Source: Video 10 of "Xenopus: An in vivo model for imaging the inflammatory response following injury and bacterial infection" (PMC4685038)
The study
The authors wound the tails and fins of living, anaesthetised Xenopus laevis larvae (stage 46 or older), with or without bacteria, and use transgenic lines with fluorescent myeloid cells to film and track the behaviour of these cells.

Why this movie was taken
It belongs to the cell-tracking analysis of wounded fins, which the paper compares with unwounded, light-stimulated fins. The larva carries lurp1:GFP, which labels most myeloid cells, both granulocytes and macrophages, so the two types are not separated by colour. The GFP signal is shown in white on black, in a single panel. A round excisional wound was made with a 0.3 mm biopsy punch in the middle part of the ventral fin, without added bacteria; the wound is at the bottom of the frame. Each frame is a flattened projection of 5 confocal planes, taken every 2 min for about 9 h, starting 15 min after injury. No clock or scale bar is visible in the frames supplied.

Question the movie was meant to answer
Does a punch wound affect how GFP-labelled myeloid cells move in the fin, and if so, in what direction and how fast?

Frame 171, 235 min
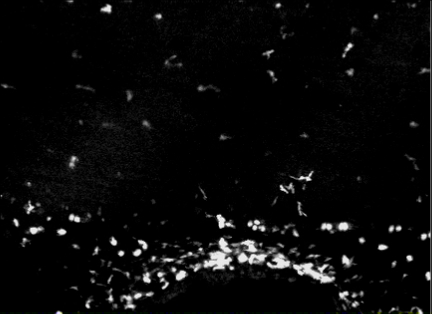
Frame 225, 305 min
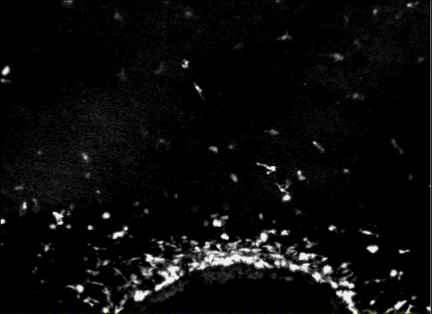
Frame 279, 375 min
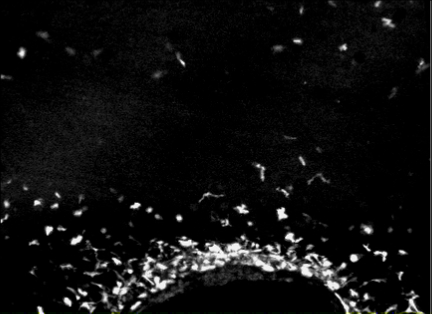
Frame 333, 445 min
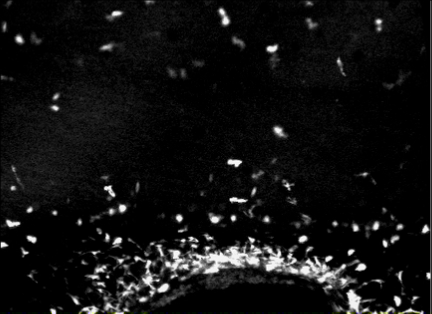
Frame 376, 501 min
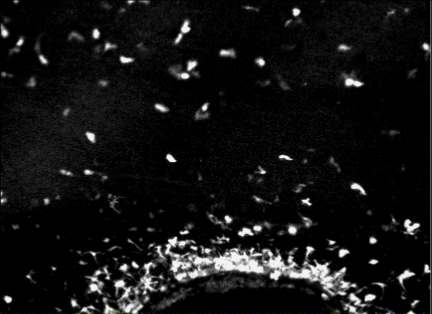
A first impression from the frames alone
Stationary star-shaped cells switch from dark to bright around the wound, as if an injury field turns on the lurp1 reporter. Seen: from about 200 min thin, branched cells brighten in fixed places with no cell seen crawling in; by 446-555 min they form a wide zone around the rim. Known: the notes cite reporter activation in non-myeloid cells, including mesenchyme, after tail amputation. Inference: fin mesenchyme near the rim may enter a wound-induced state that spreads outward, so late GFP area overstates leukocyte number. Resident macrophages raising GFP, or arrivals at another depth that then settle, are alternatives.

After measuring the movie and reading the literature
Stationary star-shaped cells light up around a wound
In one tadpole filmed for nine hours after a hole was punched in its fin, branched objects that stay put near the hole slowly begin to glow, perhaps because the "immune-cell" reporter also switches on in ordinary connective-tissue cells, as already reported after tail amputation.

The decisive tests are missing. This movie has no brightfield and no second myeloid marker, and no 9 h unwounded control is supplied. The one overlap test I could run, in mmc14, was inconclusive: green signal sat on stellate cells near the wound but also far from it. What the glowing cells are remains inference, from a single larva.

The brightening itself is seen. After a punch wound, leukocytes crowd the rim. From about 180-240 min next to the rim, and mostly later on the flanks, thin branched objects appear that stay in place. I removed moving cells with a rolling low percentile after correcting drift and discarding duplicates. The same detector found 46 static peaks near the wound and one in the far fin, which has 2.4 times the area. Nine of the 46 lie along a possible vessel. Of the other 37, 34 start dark, 32 rise without a sudden jump, 25 have their final local pattern by 430 min, and 20 meet all three tests. The remaining 17 do not, and only 8 of 37 match their final pattern at 350 min, so settling or reshaping of some cells is not excluded. In four fields followed by montage, branched shapes brightened while round leukocytes crawled past.

A general gain change is a poor explanation, because the far fin gains almost nothing static. Moving cells and background do brighten late, so intensities are not quantitative. Local tilt into focus remains possible.

The claimed outward spread is weaker. Peaks within 30 px come first (median 238 min), but medians further out are 367, 297 and 413 min, and beyond 30 px the trend is not significant (rho 0.25, p=0.21, n=27). "Earliest beside the rim" stands; a travelling field does not.

Sister movies show the fin filled with a fixed lattice of stellate cells of similar shape. Immobility and a start from darkness favour such mesenchyme over crawling macrophages, but branched mpeg1-positive cells do occupy healed wounds (Fig. 4J-K).

The source paper does not mention the effect. It treats lurp1:GFP as myeloid and uses this movie for tracks, direction and speed. Its density counts stop at 2 h, before the change.

The likely mechanism is already published: PMC7033733 reports activation of this promoter, now slurp1l, in non-myeloid cells after tail amputation, and cites mesenchyme. What is left as new is a live time course in a small sterile fin wound. It is a new case of a known kind, useful as a caution about late GFP area. The deciding test is lurp1:GFP with mpeg1:mCherry and brightfield at 4-9 h.

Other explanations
(a) Stationary macrophages raising GFP, about 18%. For: branched shape; Fig. 4J-K shows branched mpeg1+ cells in healed wounds at 8 days. Against: 34 of 37 start dark; the paper's macrophages average about 1-3 um/min. Not excluded.

(b) Myeloid arrivals that settle, about 10%. For: 5 of 37 rim-zone peaks show a step above 35% of final in 12 min, and early pattern match is poor. Against: 32 of 37 rise gradually; no entry seen in the four fields montaged. Not every peak was followed by eye.

(c) Focus/tilt, gain or autofluorescence, about 9%. For: movers, haze and background rise late. Against: 1 far-fin peak under the same exposure. Tilt local to the wound is not excluded.

(d) Uptake of GFP debris from leukocytes, about 3%. Not tested.

A faint granular band just inside the rim also rises (mean 0.5 to 11.8); epidermal reporter or scatter, untested.

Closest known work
PMC7033733 (opened) is nearest. Same promoter under the name slurp1l (cites Smith 2002 and this paper); activated in several non-myeloid cell types after tail amputation (Fig. S2E); cites atlas activation/upregulation of slurp1l in ROCs, sclerotome, mesenchyme. Left as new: only a live time course and spatial range around a small sterile fin punch, in one larva, with identity inferred.

PMC5790375 (opened): zebrafish vimentin:EGFP turns on in cells at the fin wound edge, detected by 20 h, stronger at 26 h. Different species, gene, timing and mostly rounded cells.

PMC10445729 (opened): searched passages do not mention slurp1l or lurp; not relevant.

PMC5418624 (abstract only): injury-induced careg reporter in zebrafish fin mesenchyme.

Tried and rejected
Outward-travelling field: not supported; onset medians are not monotonic and the trend beyond 30 px is not significant. First onset analysis (rho 0.79): dropped, objects included crowded rim and vessel-line structures. Second (46 peaks): corrected in a check because 9 peaks lie on a possible vessel line. My earlier statement that cells come on about 2 h later beyond 30 px is withdrawn (45-60 px median 297 min). Static-map correlation: not used, it also rises in the mid-fin. mmc14 overlap: confounded. mmc7 green-without-red: uninformative. Duplicates, splices and drift do not explain the effect.

